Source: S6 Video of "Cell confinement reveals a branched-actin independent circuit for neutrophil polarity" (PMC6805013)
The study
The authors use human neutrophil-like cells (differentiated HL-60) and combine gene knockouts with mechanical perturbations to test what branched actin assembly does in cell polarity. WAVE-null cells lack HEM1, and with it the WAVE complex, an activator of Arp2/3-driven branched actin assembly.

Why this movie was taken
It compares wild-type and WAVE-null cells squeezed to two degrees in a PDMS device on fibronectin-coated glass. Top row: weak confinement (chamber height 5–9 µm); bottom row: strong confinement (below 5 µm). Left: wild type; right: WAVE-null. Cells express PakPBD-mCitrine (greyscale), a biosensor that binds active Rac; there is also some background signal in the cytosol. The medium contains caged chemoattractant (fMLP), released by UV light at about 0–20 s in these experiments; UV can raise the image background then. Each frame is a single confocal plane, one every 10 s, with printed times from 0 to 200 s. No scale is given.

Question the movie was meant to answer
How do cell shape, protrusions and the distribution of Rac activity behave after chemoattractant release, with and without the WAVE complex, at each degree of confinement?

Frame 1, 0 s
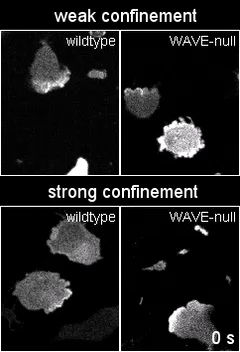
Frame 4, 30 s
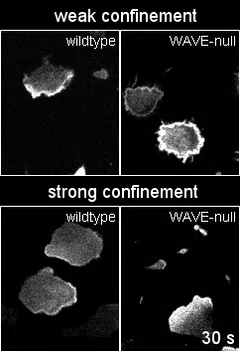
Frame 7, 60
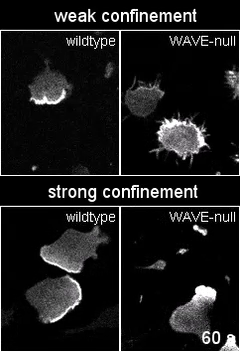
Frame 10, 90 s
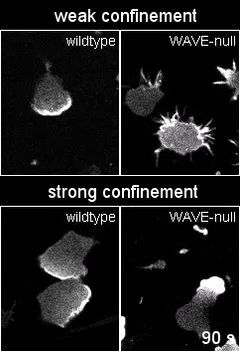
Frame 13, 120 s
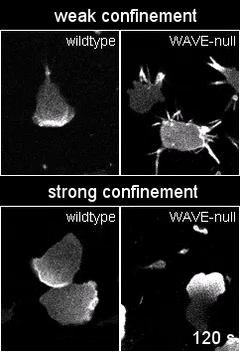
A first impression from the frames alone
A knobbed, poorly labelled end seems to form before PakPBD arrives and then captures the whole front. Seen: at 0-10 s PakPBD is strongest on one smooth edge, while the adjoining end already has knobs that are much dimmer. Label spreads along the edge onto these lobes at 20-40 s, and the original edge then drains, so that by 60 s only the lobes are strongly labelled. Inference: bulging may come first and recruit or stabilise active Rac, the reverse of the usual order in which Rac drives protrusion. A bleb could do this by exposing membrane with little cortex or myosin, or by pulling cytoplasm into that end. It would give a WAVE-independent way to choose a front. The notes record the relocation but not this order. Caveats: one cell, 10 s sampling, and a thicker lobe could exaggerate the label.

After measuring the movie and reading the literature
Blebs slightly precede Rac signal, already reported
In one of one squeezed WAVE-null neutrophil-like cell, the active-Rac label moves from one edge to a lobed corner that becomes the front, but that corner was already moderately labelled, so the movie does not show bulging coming first; the paper itself already reports that edge extension runs about 6 seconds ahead of Rac.

The tests that would decide this cannot be run on the movie: it has no membrane, volume, actin or myosin marker, and frames are 10 s apart. What follows is about one cell, with one cell of S10 Video as a faster comparison.

Relocation is real in 1 of 1 cell. PakPBD starts strongest on the left edge; by 40 s the lobed upper right corner exceeds it (195 v 179), and by 70 s the left edge has drained to 80.

The claimed order is not shown. The lobes are dimmer than the left edge at 0 s (149 v 226), but already 1.46 times the body and above the other rims. In 10 of 10 steps the edge beneath new top area was brighter than the body one frame earlier. Against me: the lobe/body ratio dips to 1.24 at 10 s while the edge gains area, which fits a small bulge-first step; the ratio keeps rising during outgrowth; the lobe saturates progressively; and the coarse lag in this cell favours later fluorescence. Label and outgrowth therefore rise together, and neither clearly leads.

In S10, at 1 s, about 21 of 23 bleb events start from edge already Rac-high. Two real events start from edge at body level, and the bleb is then 1.8-2.3 times the body; both flank an existing bright bleb. Base label does not rise before bulging more often than chance (16 of 35 candidates), and correlation is higher with later than earlier PakPBD (0.27 at +10 s, 0.17 at -10 s). Thus blebs do run ahead locally, mostly inside an existing Rac zone. Two of two late blebs measured fade without becoming the front. Filling and blur could produce part of the lag. S10 lags are method-dependent and affected by tail segmentation errors.

The best explanation is the paper's own: a Rac zone permits blebbing, and extension slightly precedes local Rac. It reports a 6 s lead in 35 WAVE-null cells, reversals near the zone edge and a bleb-based positive feedback circuit. Wild type gives 9 s (21 cells), so the order is not special to WAVE loss. This cell is itself in Fig 5B. S3 Fig shows polarity needs uncaging in wild type. Other opened papers report Rac or Ras before or with adhesive protrusion, or Rac at the rear of melanoma blebs.

Seen: relocation to a moderately labelled lobed corner. Untested: that the knobs are blebs, and that bulging chose the front. What is left as new is that one corner beat an edge with more Rac, in a single cell.

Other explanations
1. Bulge first, Rac captured afterwards (first reader). For: dim lobes at 0 s, dip at 10 s with new area, lag sign in checks real S10 events, paper's 6 s lag in 35 cells. Against: lobe already 1.46x body at 0 s; about 21 of 23 S10 events start in Rac-high edge; 2 of 2 late S10 blebs measured fade and do not become the front (about 1.1-1.3x body, one brief 1.5x), although both brighten somewhat when they bulge. About 17% as the full account of this cell.
2. Rac first, triggering the lobe's growth. For: label rises at 20-30 s, early in the outgrowth. Against: no pre-bulge rise in S10 (16 of 35), population lag the other way, saturation hides the later rise. About 8%.
3. Optical: thin or moving edge dim in a single plane, or thick lobe bright. For: no membrane/volume marker; new S10 patches go 2.44x to 2.84x in 1 s (overlapping patches, not independent), as filling or blur would give. Against: old edge drains to 80 while lobes stay at 169 or more through 70 s; the 2 fading S10 blebs are not bright merely for being blebs. It may explain part of the short lag. About 5% as main cause.

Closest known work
PMC6805013 (opened; source paper), nearest: same cells, sensor and confinement, same conclusion from 1 s imaging of 35 WAVE-null cells. Left as new: only that, in this one cell, the corner that takes over starts with less label than the edge it replaces.
PMC13364714 (opened, passages): confined melanoma leader blebs; Pak-GBD places Rac at the bleb base, and forcing Rac to the tip retracts the bleb; opposite position, no bulge-first timing in the passages read.
PMC8942371 (opened, passages): Rac1-GTP high 20-30 s before protrusion, lowest at peak velocity; adhesive protrusions, opposite order.
PMC4766498 (opened, passages): Rac1 rises immediately with PDGF-induced protrusion in fibroblasts; no blebs.
PMC3127810 (opened, passages): new pseudopod preceded by a new Ras patch in Dictyostelium; opposite order.
PMC5532237 (search result only, not opened): bleb sites predicted from cell geometry in Dictyostelium.

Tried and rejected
UV background at 10-20 s: subtracted, does not create the relocation. Saturation: 13% of lobe rim at 30 s, 29-36% at 40-60 s; because of it I withdrew the claim that label plateaus before outgrowth. Main-movie part of a check: segmentation failed, discarded. S10 patches in a check (154) overlap in time and are not independent; replaced by event counts. Of the 13 low-base S10 events 11 were segmentation errors. Time-reversed lag control mirrors the curve by construction, so it checks only the code. Wild-type S12 lag: segmentation lost the cell, no result. 'Every bulge captures Rac': 2 of 2 late S10 blebs measured fade. Drift: debris stays in place by eye.

